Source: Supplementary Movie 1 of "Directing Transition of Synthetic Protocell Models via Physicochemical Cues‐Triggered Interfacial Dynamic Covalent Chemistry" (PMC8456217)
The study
The authors build cell-like compartments from simple chemicals, with no living cells. A water-soluble polymer carrying amine groups (PAH) is joined to an oily aldehyde (DOBA) by reversible imine bonds, which are sensitive to acid. The authors test how physical and chemical cues such as homogenisation, solvent evaporation, pH and added small molecules affect the compartments.

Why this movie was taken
It follows a water dispersion of PAH-DOBA nanocapsules (about 80-120 nm across, too small to be resolved by light microscopy) brought to pH 6.0 and given ATP, a negatively charged small molecule. It is a single-panel, greyscale optical microscopy movie; no dye or fluorescent marker is mentioned. Total recording time is stated as 500 s, played at 35 times real speed and 7 frames per second, so about 5 s between frames. No clock is printed; the exact moment of ATP addition relative to the first frame is not stated. Scale bar 20 µm.

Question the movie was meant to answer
Does the appearance of the dispersion change over time under these conditions, and if so, when, where and how?

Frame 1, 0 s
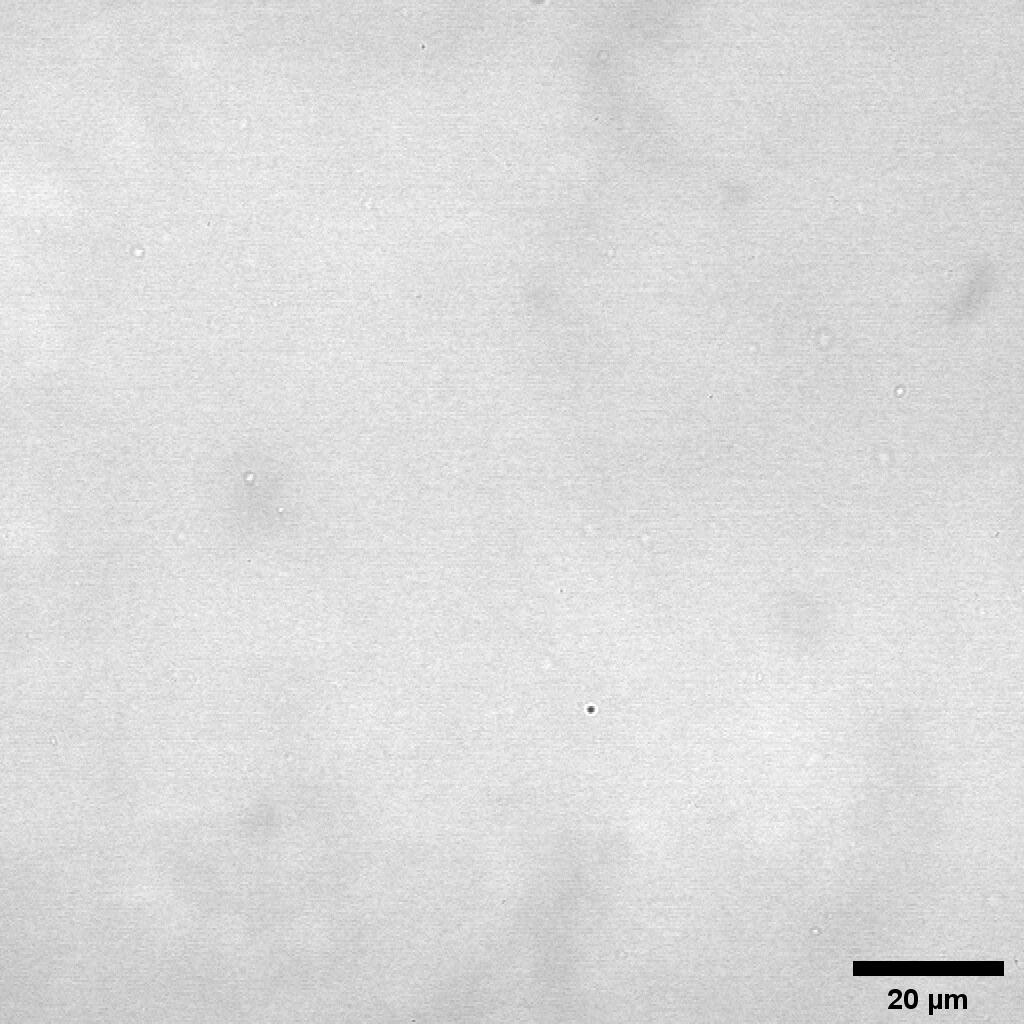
The system is a dispersion of nanocapsules that assemble themselves from two chemicals. PAH, a water-soluble polyamine, carries oily DOBA tails through imine bonds, and the resulting amphiphile probably buries its tails away from water while its charged amines face outward. Mutual repulsion between these protonated amines should keep the capsules apart. Imines form and hydrolyse reversibly, and acid favours hydrolysis, so at pH 6.0 some tails are probably being released and more of the polyamine left free and positively charged. ATP, carrying roughly three to four negative charges at this pH, can bridge those amines; in other work, polyamines and ATP separate into polymer-rich liquid droplets called coacervates. The experiment asks whether the two cues together reorganise the capsules, whether by clumping, fusion, dissolution or droplet formation.

For now the material appears to remain dispersed below the resolution of the microscope: the medium is almost uniform, as expected for capsules about 100 nm across. A few isolated, roughly micrometre-sized particles are scattered through it, one sharply refractile and others faint or out of focus. They could be early droplets, small aggregates or contaminants, and one frame cannot distinguish these. No population of micrometre-scale compartments exists yet, although ATP may already be binding the polymer unseen.

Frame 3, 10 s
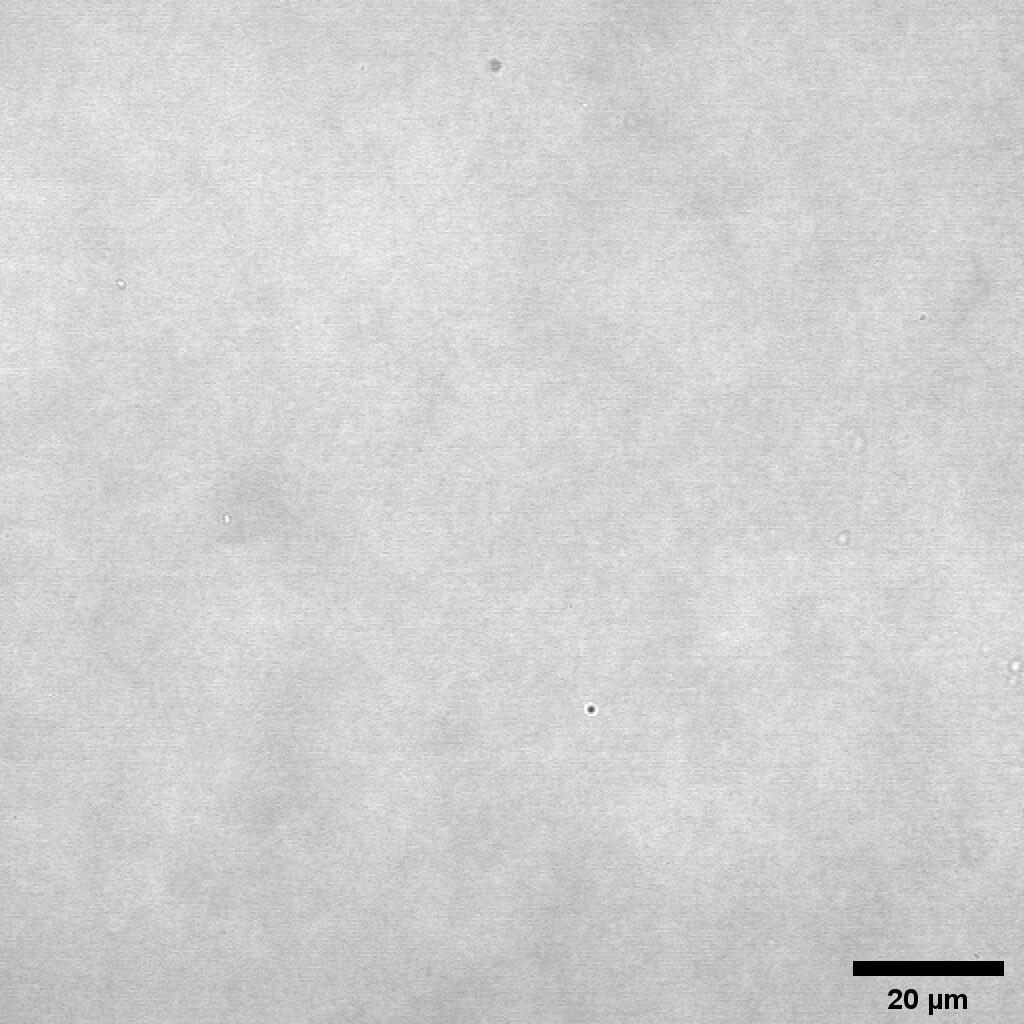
The capsules have still not organised into resolvable compartments, but the dispersion may be starting to scatter more light. The field darkens slightly in each successive frame and the broad, fixed shadows soften, as expected if ATP were drawing polymer-coated capsules into clusters still too small to resolve. The change is slight, though, and a shift in lamp brightness or exposure could account for the darkening.

The few micrometre-sized particles are mostly being carried by the liquid: several well-separated ones drift the same way by a few micrometres and slow in the second half of the interval. This is probably residual flow from loading or mixing, since Brownian motion would scatter their directions. The dark particle newly in view probably drifted in from the edge rather than forming here. The sharply refractile particle stays put while the others move, so it is probably stuck to the glass or debris, making my earlier "early droplet" option less likely for it.

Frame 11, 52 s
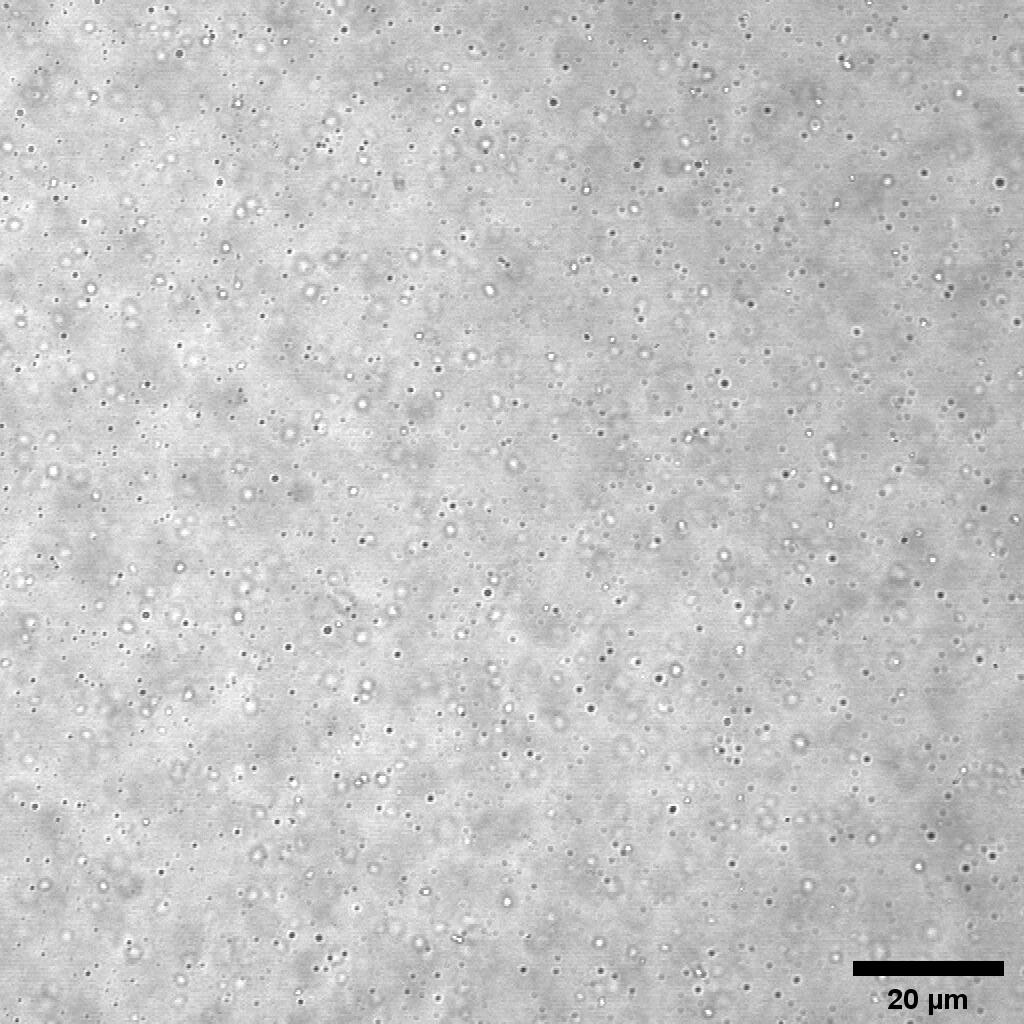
The dispersion is now turning into micrometre-scale compartments, probably by phase separation: ATP crosslinks the protonated amines, cancels their mutual repulsion and condenses the polymer into ATP-rich coacervate droplets. Fine granularity appears throughout the field by 16 s, discrete particles by 26 s, and hundreds of larger, more contrasted ones, mostly about 1 µm across, by 52 s. Such widespread onset suggests the medium became unstable almost everywhere, rather than a front advancing from one site.

The particles look round and separate, unlike branched clumps, which favours liquid droplets, though this close to the resolution limit roundness is weak evidence. They probably grow by taking up remaining polymer and capsules and by fusing, but I see no clear fusion. Whether intact capsules merge, or acid-released polymer condenses afresh, is unresolved. Many in-focus particles hold position from about 31-36 s, so they have probably settled on, or formed at, the glass; blurred ones lie at other depths. The slight darkening at 10 s now looks more like early clustering.

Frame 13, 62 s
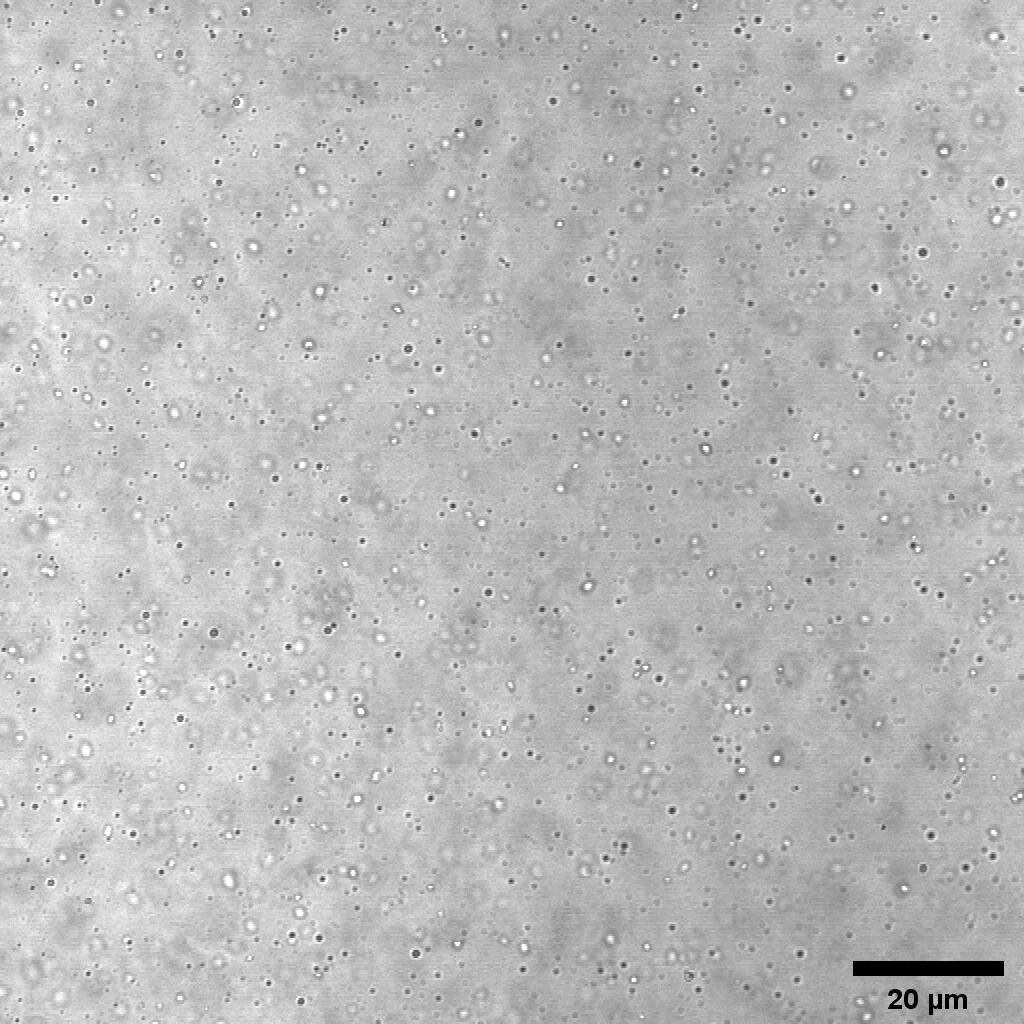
Coacervation has moved from widespread appearance to growth and settling: droplets formed in the liquid are probably sinking, because the condensed polymer-ATP phase is usually denser than water, and joining those already at the glass. Many in-focus droplets keep their positions from 52 to 62 s, while blurred ones at other depths rearrange between frames. A few newcomers, up to about 1.5 µm across, come into sharp focus by 57 or 62 s where no comparable droplet sat at 52 s, so arrival from above explains them better than growth in place. The settled droplets themselves enlarge little, if at all.

Fusion remains unproven. One larger droplet gains a small neighbour by 57 s, and the two still look distinct at 62 s. Merging could be slowed by a viscous interior or by a surface coat of DOBA-bearing polymer, or the pair may only be close, not touching. A broad dark zone also spreads across from one side of the field, while the far side hardly changes. A general rise in scattering, or a drifting lamp, should darken the whole field together, so the zone is more likely something passing overhead, such as a refracting meniscus or a change in the suspended layer.

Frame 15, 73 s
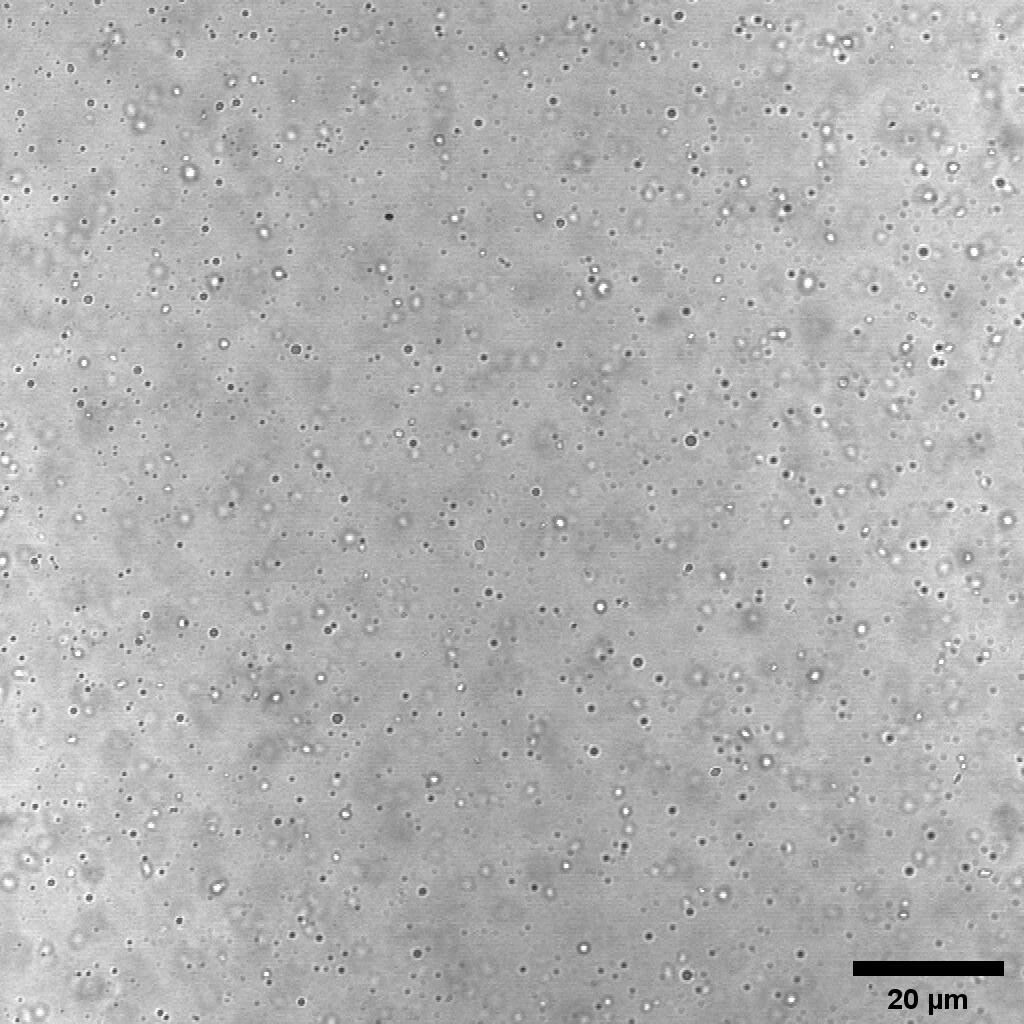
The coacervate droplets are still sinking onto the glass, and the latest arrivals are among the largest so far. Several, about 1.5 µm across, come into sharp focus by 68 or 73 s. One is probably traceable: a blurred, bright droplet moves sideways by 2-3 µm from 62 to 68 s, then sits sharply focused beside its last position at 73 s, which strengthens the case for arrival from above.

Bigger droplets should sink faster, so their late arrival suggests that they started higher or were still growing in the liquid by absorbing polymer or merging. Blurred droplets are sparser in the middle of the field at 73 s, but this sparse patch coincides with the dark zone, which has now moved about half-way across, and blurred droplets are plentiful again behind it. The patch therefore reflects flow or refraction in the passing zone more than lasting clearing of the liquid.

The settled droplets mostly keep their places and sizes. One close pair stays distinct throughout, so even near neighbours do not readily fuse on this timescale; adhesion to the glass probably holds many apart. Whether they are hollow or uniform inside cannot be read from their dark centres and bright rims, which depend on focus.

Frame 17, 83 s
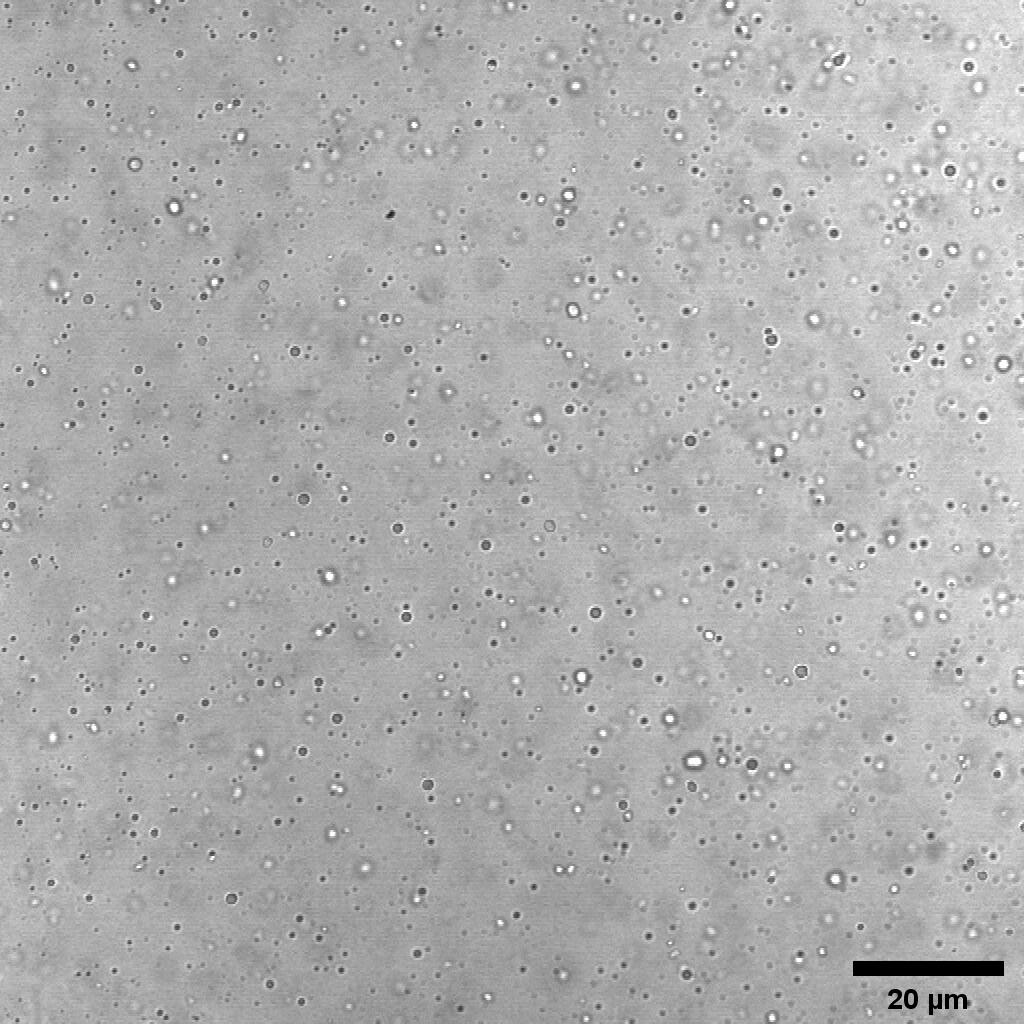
The coacervate droplets reaching the glass keep getting larger: at least half a dozen newcomers, about 1.5-2 µm across, come into sharp focus by 78 or 83 s, while droplets already attached keep their places and sizes. Growth therefore seems to happen mainly in the liquid, where drifting droplets can meet and merge, and adhesion to the glass probably halts it. By a rough Stokes estimate, assuming a modest density excess, such droplets sink only about 0.1-0.2 µm/s, so these probably formed within some tens of micrometres of the glass.

One probable landing begins as a bright, slightly elongated, blurred body at 73 s, becomes a ring at 78 s and a round, sharp droplet at 83 s, about 2 µm away. It may be two droplets merging, but defocus could produce the same elongation.

The dark zone has now reached the far side of the field, where blurred droplets and broad shadows are thinnest. They are densest on the side it crossed first, denser even than before it passed, so the suspended supply there has been renewed by flow or by droplets settling from higher up. The uneven haze is therefore poor evidence that the liquid is clearing.

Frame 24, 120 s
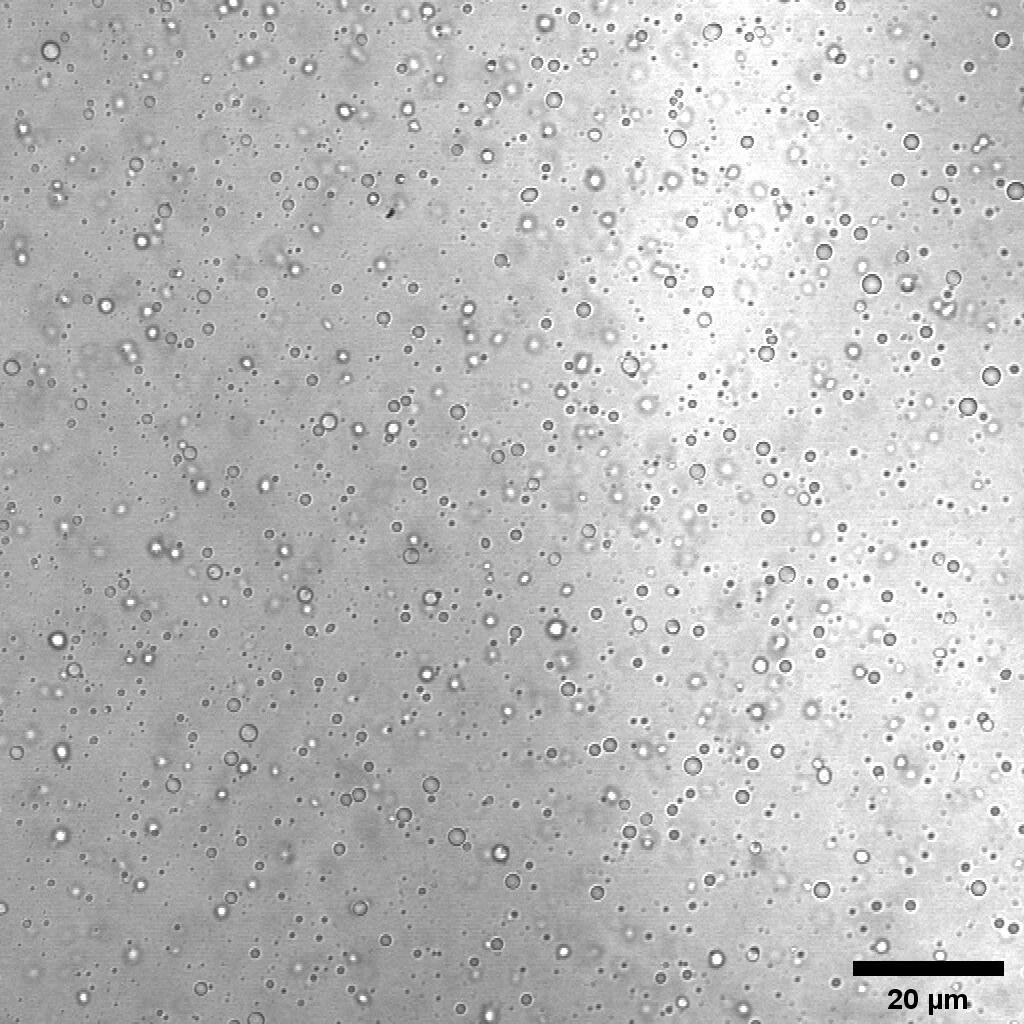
The droplets now prove to be liquid. On the side of the field still rich in suspended material, two touching droplets at 104 s become one elongated body at 109 s and a single round droplet, about 2 µm across, by 115 s. That is coalescence followed by surface tension rounding the product within about 10 s, which argues against a rigid coat or gel. It also corrects my view that adhesion to the glass halts growth: droplets at the glass can fuse when they touch. Nearby droplets that stay distinct are probably just separated or pinned.

Most enlargement still comes from arrivals: many newcomers of 2-2.5 µm join smaller attached droplets that hold their places, so merging probably continues in the liquid.

A bright zone advances across the field from about 104 s at roughly 2 µm/s without carrying attached droplets. It could mark clearer liquid passing overhead, but a moving meniscus refracting the light is as likely, and blurred droplets persist within it.

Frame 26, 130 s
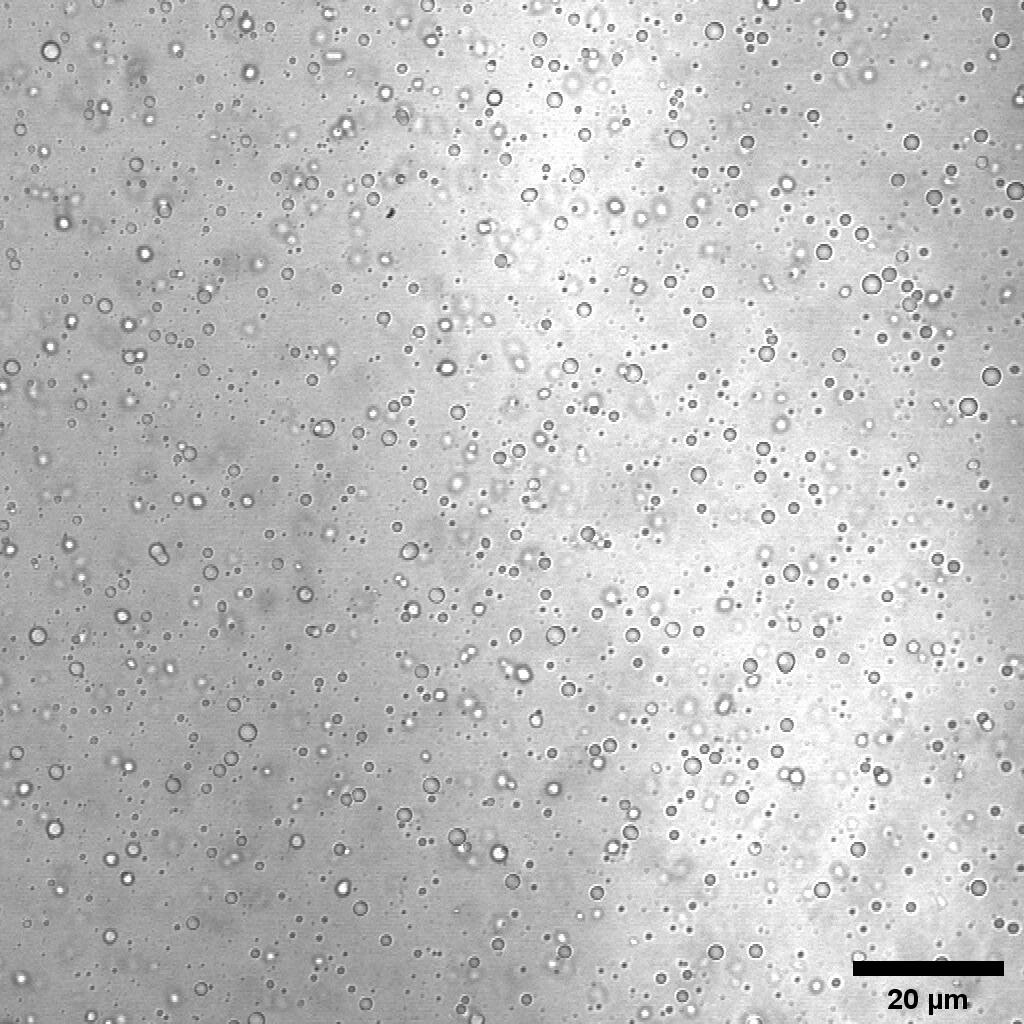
Coalescence continues alongside landing. On the side still rich in suspended material, two blurred droplets about 2.5 µm apart at 120 s draw closer as they sink, and by 130 s they form one peanut-shaped body in focus: either a neck is opening between them or they are overlapping, and whether the body rounds up will decide. Elsewhere a droplet of about 1.5 µm at the glass gives way by 130 s to a larger, slightly elongated one, probably as an arrival merges with it.

Landing is traceable too. One bright, blurred droplet is sharp by 125 s, about 2.5 µm across; another drifts 2-3 µm before coming into focus at 130 s. Most attached droplets keep their places and sizes, so collision seems to drive growth more than steady uptake from solution.

The bright zone advances another 20 µm or so and the field behind it darkens again. It is therefore a passing band, favouring refraction over clearing, although blurred droplets are indeed sparser behind it.

